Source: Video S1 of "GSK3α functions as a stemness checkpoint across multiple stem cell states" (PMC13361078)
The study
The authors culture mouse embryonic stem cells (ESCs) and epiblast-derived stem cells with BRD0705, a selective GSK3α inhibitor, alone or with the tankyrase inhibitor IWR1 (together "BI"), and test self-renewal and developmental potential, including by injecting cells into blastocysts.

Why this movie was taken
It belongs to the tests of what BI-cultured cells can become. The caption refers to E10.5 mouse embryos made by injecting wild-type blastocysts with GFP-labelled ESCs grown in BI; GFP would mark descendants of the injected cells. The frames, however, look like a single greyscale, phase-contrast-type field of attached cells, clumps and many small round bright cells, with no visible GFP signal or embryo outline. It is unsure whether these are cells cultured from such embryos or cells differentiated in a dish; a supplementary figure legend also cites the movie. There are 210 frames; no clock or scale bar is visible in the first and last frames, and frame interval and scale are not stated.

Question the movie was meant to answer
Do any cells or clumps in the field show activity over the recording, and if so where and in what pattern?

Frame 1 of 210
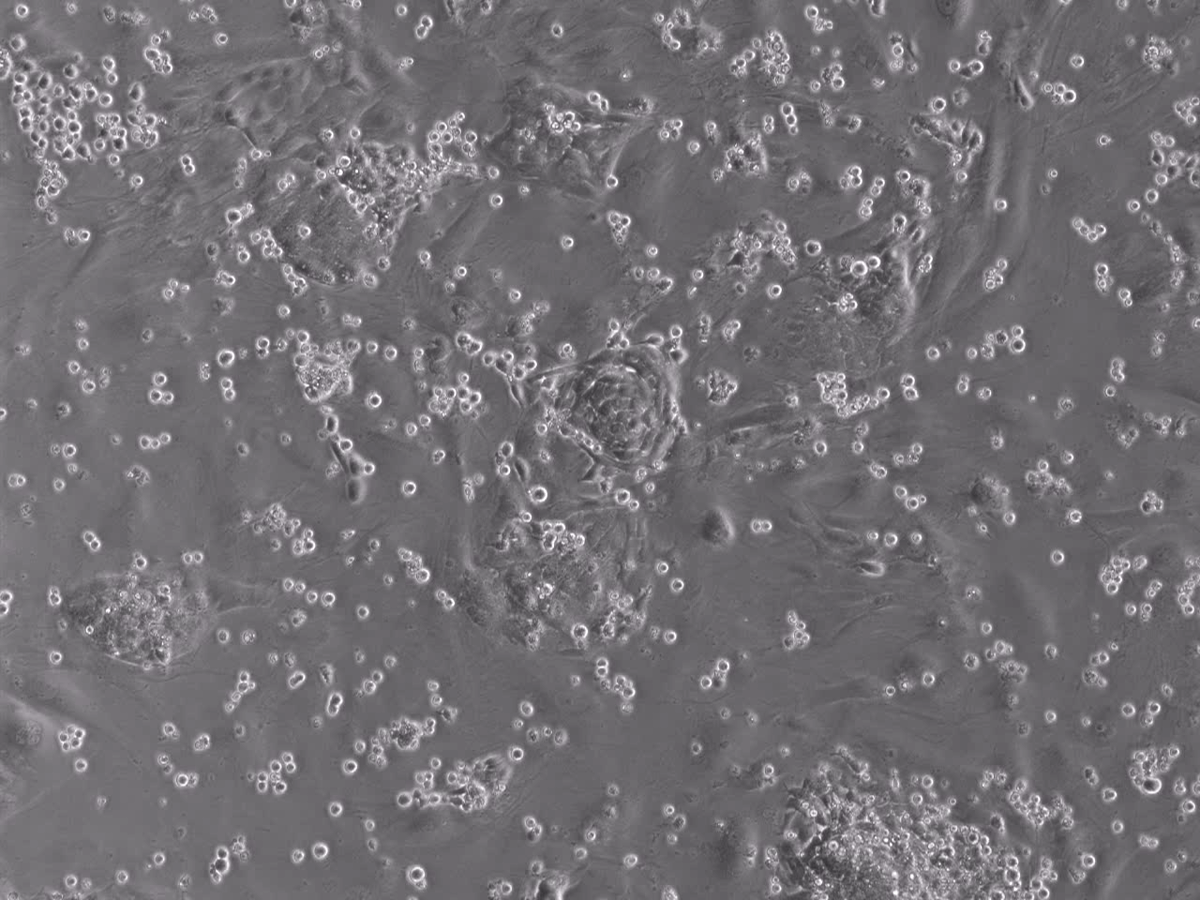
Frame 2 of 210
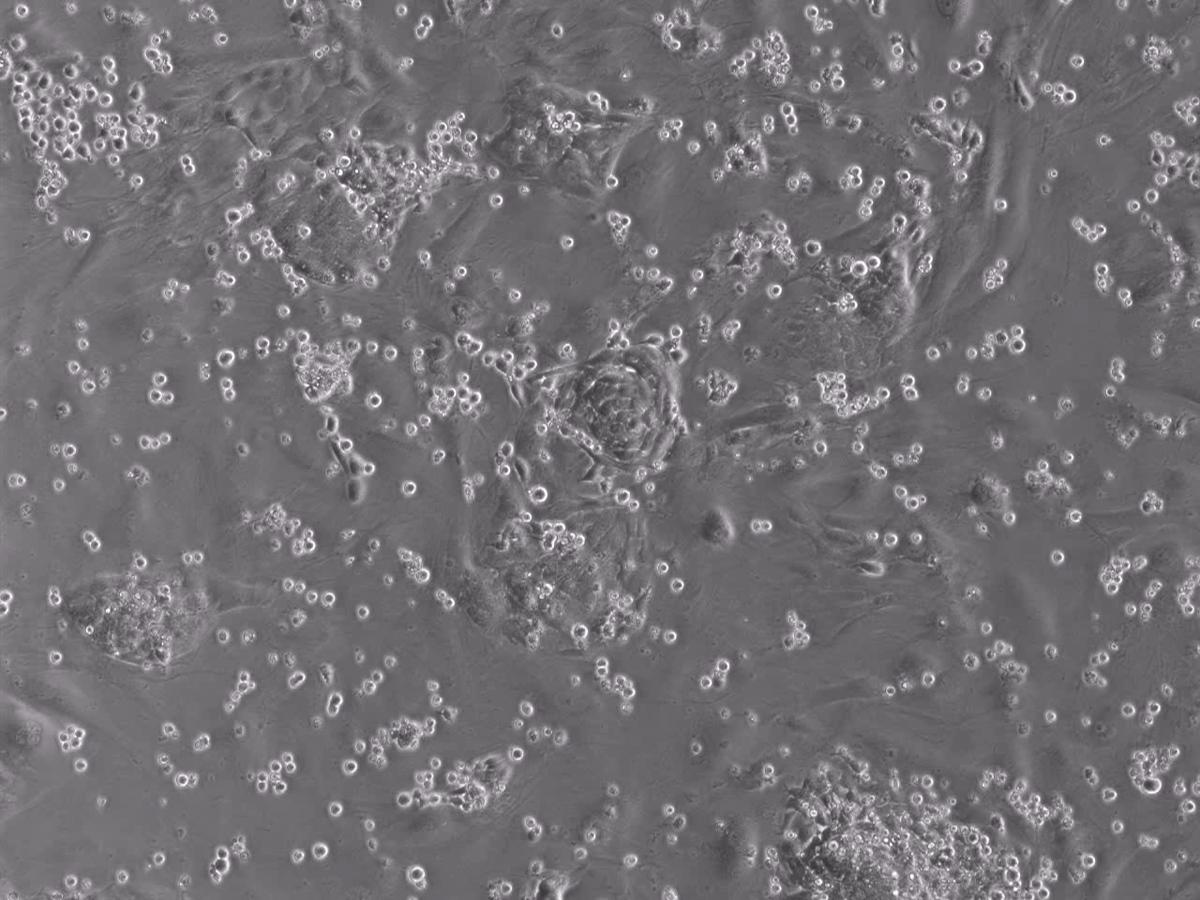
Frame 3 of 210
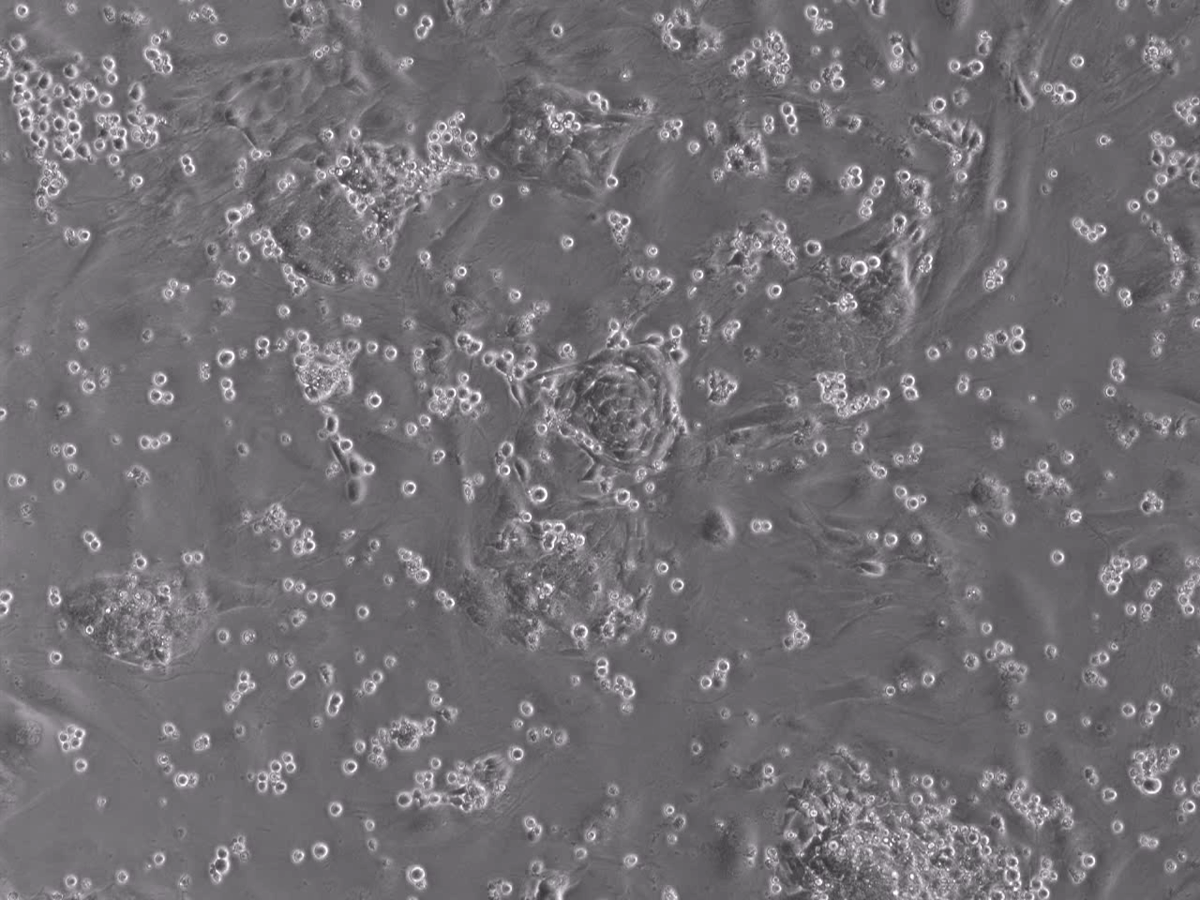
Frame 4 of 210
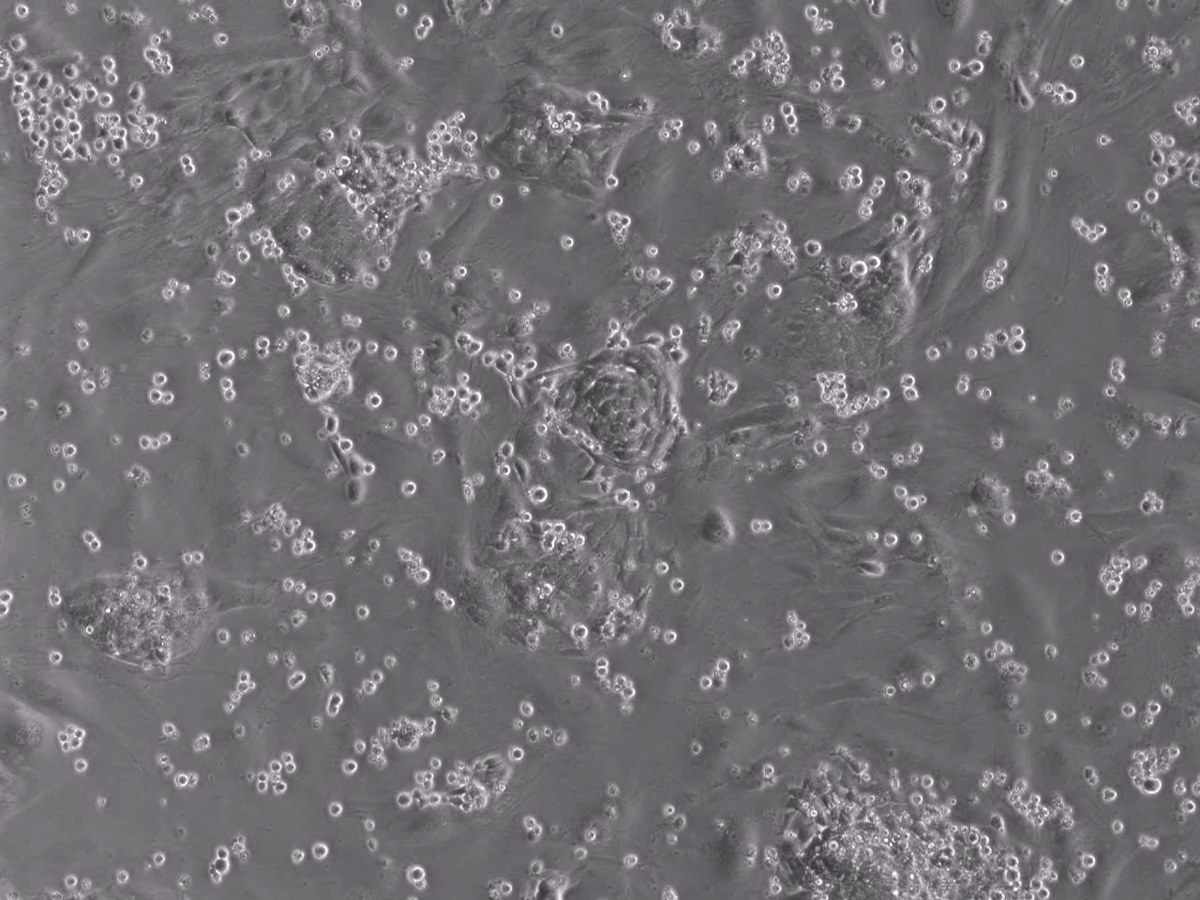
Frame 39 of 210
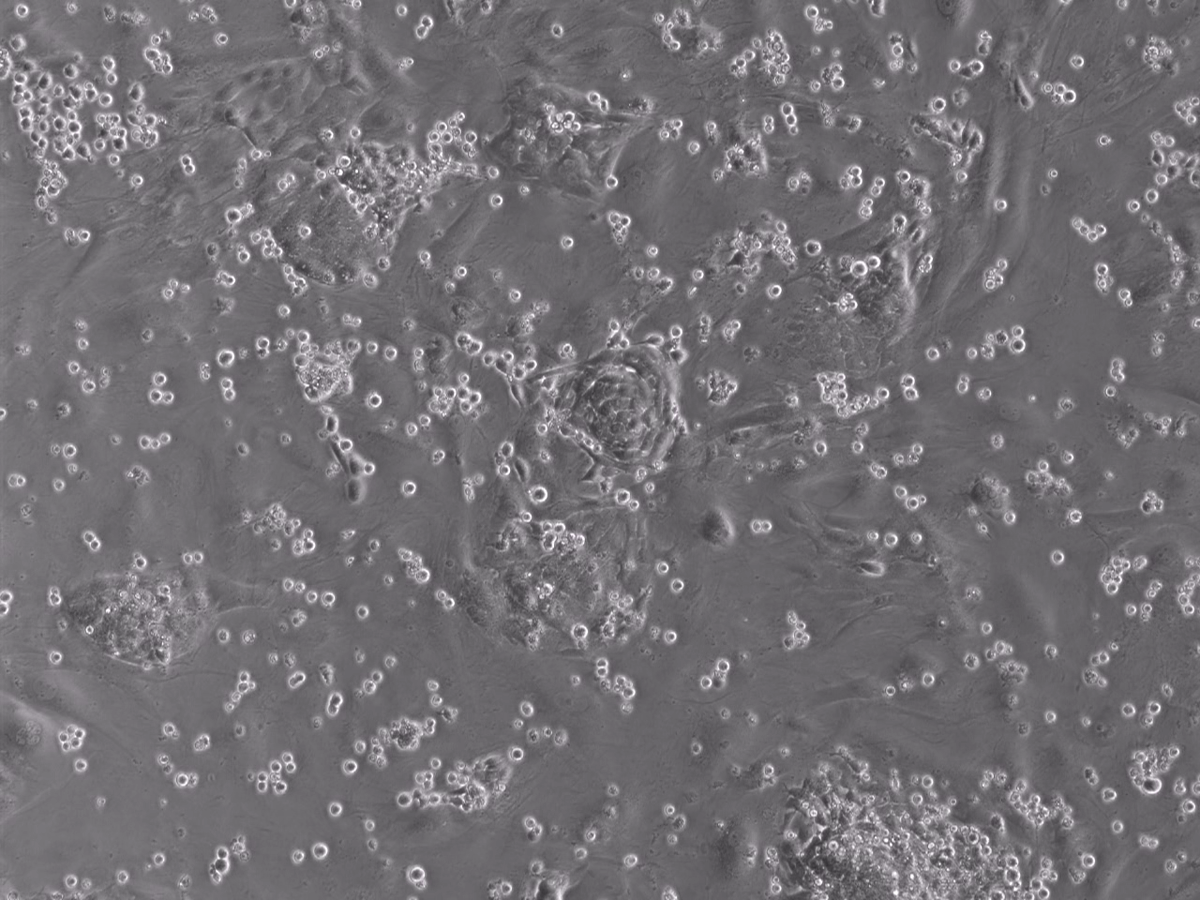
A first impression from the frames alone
Two small groups of cells beat spontaneously in an otherwise still mixed culture. The notes show repeated fast shortening with slower, complete release at two sites: nine strokes in the cluster and five in the nodule. The dense mounds, flat patch and stroma have no detected pulse. From established knowledge, fast shortening with slower recovery fits calcium-triggered myofibrils, so immature cardiomyocytes are the likeliest cells (inference). If these cells descend from BI-cultured ESCs, those ESCs can form working muscle. This view shows no GFP or muscle marker, so neither descent nor cell type is established. The strokes are under a tenth of a round cell's width, so the contact sheets hardly show them.

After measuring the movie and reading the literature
Two patches of heart-like cells, two beat rates
In a dish of cells from a chimeric mouse embryo, two neighbouring patches twitch like young heart muscle at two different rates; the paper already reports the beating, and its published GFP picture covers only the slower patch.

What cannot be tested comes first. This is one movie of one field, with no companion culture from uninjected embryos or standard-medium chimeras, no muscle stain and no stated frame rate. Cell type is therefore inferred, and nothing here tests an effect of the inhibitors.

What is seen is clear. Two patches beat. An angular cluster above the central nodule shortens nine times, 18-28 frames apart; the nodule, mostly its right rim, shortens five times, 40-49 frames apart. Shortening takes one to three frames. Release is slower in all nine cluster strokes and, by half-time, in four of five nodule strokes; the last nodule stroke is cut off before it finishes. A scan of the whole field finds each rhythm around its own patch and nowhere else. Movement is about one pixel, which is why still frames hide it. Three of the 14 onsets sit beside duplicate or compression-burst frames; the other 11 do not, and silent control regions rule out a codec cause.

The rates differ. Nodule strokes fall at scattered phases of the cluster's cycle, which excludes tight locking, but with four or five strokes weak coupling could easily be missed. Separate rates are ordinary: cultured E10.5 heart cells start beating by themselves and synchronise later, and separate clusters keep their own intervals.

The paper already reports the beating. Its supplement says these are mixed cells from E10.5 chimeras and that the movie shows beating GFP-positive muscle cells. Registering the published phase picture to the movie shows the same field, and the nodule glows green. Two points weaken the link from beating to donor origin. The green is brightest in the nodule's core, which moves little, and dimmer in the rim that moves; a quarter of the moving pixels fall outside a green outline drawn by eye, though dragging of neighbours, smoothing or outline error could explain that. And the published picture starts at about row 214-221, below the body of the faster cluster (rows 80-200), so one of two beating sites has no published GFP at all. The main figure has no panel of this culture, and the methods I read do not describe it.

Verdict: the beating is real and in the source paper. Cardiac identity is likely, donor origin is fairly likely for the nodule and unknown for the cluster. What is left as new is the site count, the two rates and the gap in GFP coverage. Interest is low. GFP imaging and troponin T staining of the upper cluster would close the gap.

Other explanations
1. Compression or duplicate-frame artefact: for, 3 of 14 onsets adjoin such frames; against, the other 11 do not, and strokes are local with separate timing. About 1%.
2. Fluid or stage jolts: against, they would move the field together. About 1%.
3. Skeletal or smooth muscle: E10.5 is early for skeletal contraction and smooth muscle is slower (established knowledge); the paper itself says only 'muscle cells' and no marker excludes it. About 10%.
4. The two sites share a pacemaker or are loosely coupled: lags after the last cluster onset are 3, 16, 19, 11, 6 frames; phases of the four strokes inside measured cycles 0.11, 0.89, 0.70, 0.41, resultant 0.14; the fifth phase, 0.25, used an assumed cycle. Distance to the nearest cluster onset equals the shift null (6.0 against 6.0 frames). Power with four strokes is 1.0 for tight locking (SD 0.05 cycle), 0.65 at SD 0.1 and 0.31 at SD 0.15. So tight one-phase locking is excluded; weak coupling is not. Fixed coupling about 3%, weak coupling about 20%.
5. Beating cells are host: for the nodule about 25% (moving rim is the dimmer GFP zone, 25% of moving pixels beyond the outline); for the cluster untested, as it lies above the GFP panel (panel top y about 214-221; cluster body y 80-200).

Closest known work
Nearest: PMC13361078 (source, opened): same movie, already states beating GFP+ muscle cells. Left as new: site count, two rates, and the gap in GFP coverage.
PMC9866089 (opened): E10.5 mouse cardiomyocytes in culture beat from day two, synchronise after three days, wild type 59 +/- 5 bpm; same stage and behaviour, but purified heart cells with alpha-actinin staining, no chimeras.
PMC8178324 (opened, passages): clusters of embryonic mouse and hES cardiomyocytes have their own interbeat intervals; notes fibroblasts suppress synchronisation; engineered clusters from E14 hearts.
PMC3988182 (opened, passages): ESCs kept with CHIR99021, bFGF and activin contribute to chimeras; different inhibitor, no beating culture in the passages seen.
PMC5465063 and PMC13424318 (search listings only, not opened): GFP ESC chimeras at 10.5 dpc; GSK3alpha-based ESC culture across species.

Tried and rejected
More beating sites suggested by the variance map (x1010 y50, x915 y80, x570 y290, x850 y410, x1085 y600, x1000 y810, x720 y800): irregular jitter or slow drift, no strokes. Tight phase locking of the two sites: excluded; weak coupling: not testable with four to five strokes. Longer strokes after longer intervals in the cluster: r = 0.47, p = 0.24, not supported. Compression and duplicate frames as cause: rejected. Full GFP coverage of the moving rim: not found, 75% of moving pixels inside the outline. My earlier wording that the patches beat independently is withdrawn in favour of different rates with no detected tight locking.

